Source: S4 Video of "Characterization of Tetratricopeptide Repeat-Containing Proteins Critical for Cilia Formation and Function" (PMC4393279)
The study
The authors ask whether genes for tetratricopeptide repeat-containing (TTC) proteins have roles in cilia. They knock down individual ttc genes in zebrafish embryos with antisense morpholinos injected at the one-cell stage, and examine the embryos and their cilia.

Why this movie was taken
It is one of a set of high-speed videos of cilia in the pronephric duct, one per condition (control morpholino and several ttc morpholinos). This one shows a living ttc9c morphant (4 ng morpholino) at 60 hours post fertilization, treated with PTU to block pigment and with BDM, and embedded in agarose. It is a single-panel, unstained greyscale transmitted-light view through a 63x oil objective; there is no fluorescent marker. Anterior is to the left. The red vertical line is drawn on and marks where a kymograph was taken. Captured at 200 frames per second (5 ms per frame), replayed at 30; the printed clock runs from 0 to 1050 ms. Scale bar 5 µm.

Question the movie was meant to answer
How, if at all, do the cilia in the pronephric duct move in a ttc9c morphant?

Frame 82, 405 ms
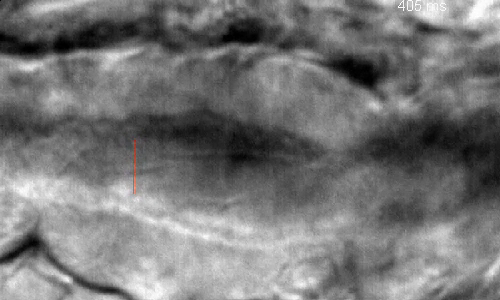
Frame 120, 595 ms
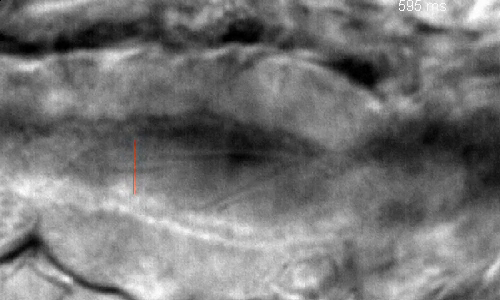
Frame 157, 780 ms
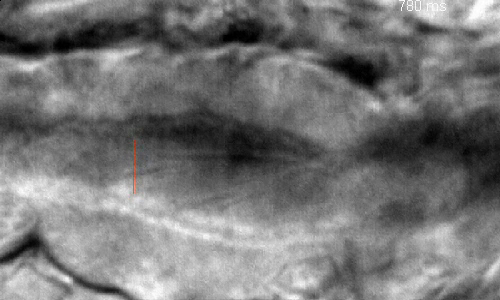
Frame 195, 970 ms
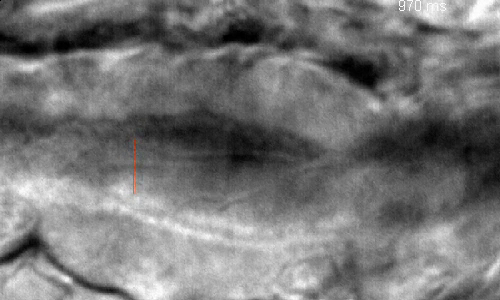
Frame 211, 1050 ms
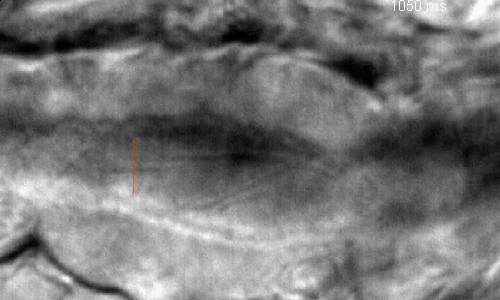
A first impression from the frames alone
The irregular cilium's large swings may lock to the long cilium's beat and resume in phase after a pause. The notes say the two cilia have no consistent timing, but the late large swings suggest otherwise. In the kymograph, the line cilium peaks toward the axial bundle near 615, 705 and 980 ms. The long cilium is lowest on its wall near 600, 690 and 960 ms, so the lags are about 15, 15 and 20 ms. The 705 to 980 ms gap, which includes the pause, is about three long-cilium periods of 90 ms. The line cilium is rising again as the movie ends, as the same lag would predict. The smaller swings near 95 and 545 ms do not fit this phase. Coupling through the lumen fluid that acts only when the cilium beats strongly is one inference. Because swings within one burst are not independent, this amounts to roughly one coincidence and could be chance.

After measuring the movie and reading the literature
Apparent timing lock between two cilia: unproven, probably chance
In a one-second movie of a zebrafish kidney duct, a stop-and-go cilium makes its last three big swings at a similar point in a steadily beating neighbour's cycle, but an earlier strong swing ignores that timing and the match is within what two unconnected cilia would often give by luck.

The duct of this ttc9c morphant holds a long cilium beating at about 10-11 Hz and, about 8 um anterior, a cilium that mostly lies still and occasionally swings. The first reader asked whether the late swings are timed by the long cilium and resume in phase after a pause. The decisive tests, many restarts or stopping the long cilium, cannot be run on one second of film.

The timings are right. The large peaks at 613, 707 and 982 ms lag the long cilium's lowest points by 14, 16 and 23 ms, and the gap across the pause, 275 ms, is close to three long cycles, 268 ms. The movements appear in several columns and in raw frames, with drift at most 0.15 px.

The inference is not supported. Three of four strong peaks share a phase (0.15-0.26); the fourth, at 90 ms, is at 0.88. Those three come from two bursts and one restart. Shifting each burst independently, keeping its own intervals, gives p=0.18-0.57 in all six event sets. Per-burst phases of 0.10, 0.62, 0.85 and 0.73 do not differ from random (p=0.40). A fixed 11 Hz clock fits the late swings as well as the neighbour does (0.69 against 0.67): cilia of similar rate keep a near-constant lag for a few beats without coupling.

Fluid coupling might also nudge the resting cilium. Its wobble at the long phase, 0.39 px, is not above a scan of other frequencies, though larger than that of one fixed edge, 0.15 px. A pixel test that detects the long cilium and the posterior region finds nothing at the line cilium.

Results against me: six strong troughs under whole-train shifts give p=0.005, and some within-burst intervals (91-99 ms) match the long period. The trough result is one of six sets and goes to 0.38 when bursts move independently, so I keep about 10% for weak coupling.

Other movies give no support but are not strict tests. Two control bundles about 20 um apart beat at 38.2 and 35.3 Hz and drift by about 2.7 cycles; two ttc4 neighbours roughly 10 um apart repeat about every 70 and 111 ms.

The paper says morphant cilia are 'no longer synchronized' and plots one 500 ms strip; Figs 2, 3 and S1 show no beating. Intermittent synchrony of noisy flagella is known (PMC4113993). What is seen is real, correctly timed swings in one pair; locking and its cause are untested beyond this, and chance is the best explanation.

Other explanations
1. Weak fluid coupling during strong beating (about 10%). For: late lags 14-23 ms, the trough result p=0.005, near-equal periods in some bursts, and known fluid coupling of Volvox flagella at close spacing (PMC4113993). Against: 90 ms swing off phase, burst-shift p at least 0.18, no wobble above the scan. Mechanism untested.
2. Contact or linkage through the axial bundle (about 3%). For: the long cilium's upstroke reaches the bundle, whose tip exceeds surrogates at the long phase (0.194 against maximum 0.154). Against: bundle displacement and line-cilium position correlate at most 0.20 in size at lags within 100 ms, and the line cilium's edge peaks at y 160-165, while the bundle is at about y 155 where it is clear (x 170-200). Near x=150 the bundle is too faint to exclude contact.
3. Shared vibration or drift (under 2%). Drift at most 0.15 px; wall 0.052 against surrogate maximum 0.053, background 0.053 against 0.053.
4. Tracing or compression artefact (under 1%). Swings appear on several columns and in raw frames.

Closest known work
Nearest opened: PMC4113993 (passages), Volvox flagella coupled through fluid only: locked when close, short synchronous periods with slips at intermediate spacing, negligible coupling at about 2 flagellar lengths or more. Same: intermittent synchrony of noisy oscillators. Differs: healthy flagella, long records, no arrested cilium.
PMC3973360 (passages): Chlamydomonas flagella slip and return to the same phase. Differs: sister flagella of one cell, no arrest.
PMC9940908 (passages): zebrafish nose cilia synchronise only locally, coherence dropping at about 20 um. Differs: dense healthy carpets.
PMC7616080 (search summary only): Chlamydomonas mutant with antiphase beating.
Left as new if it were real: an arrested cilium restarting in phase with a neighbour, which six relevant searches did not return. It is not established here.

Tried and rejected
A first tracker failed on the long cilium. The second is good at x=128-144, fails at x=110 and 116 and late at x=150; those columns were not used. Its long-cilium upper extremes saturate near the bundle, so only minima set the phase; the first and last cycle ends (about 2-5 and 1049 ms) lie at the record's edges and are less certain. Late-only coherence (0.67) was not accepted because a constant 11 Hz clock does as well. The trough result p=0.005 was not taken as locking because it is 1 of 6 event sets and disappears under burst-wise shifts; I report it as adverse. In S3 one spectrum peaks at 18 Hz although the kymograph repeats about every 111 ms (second harmonic).

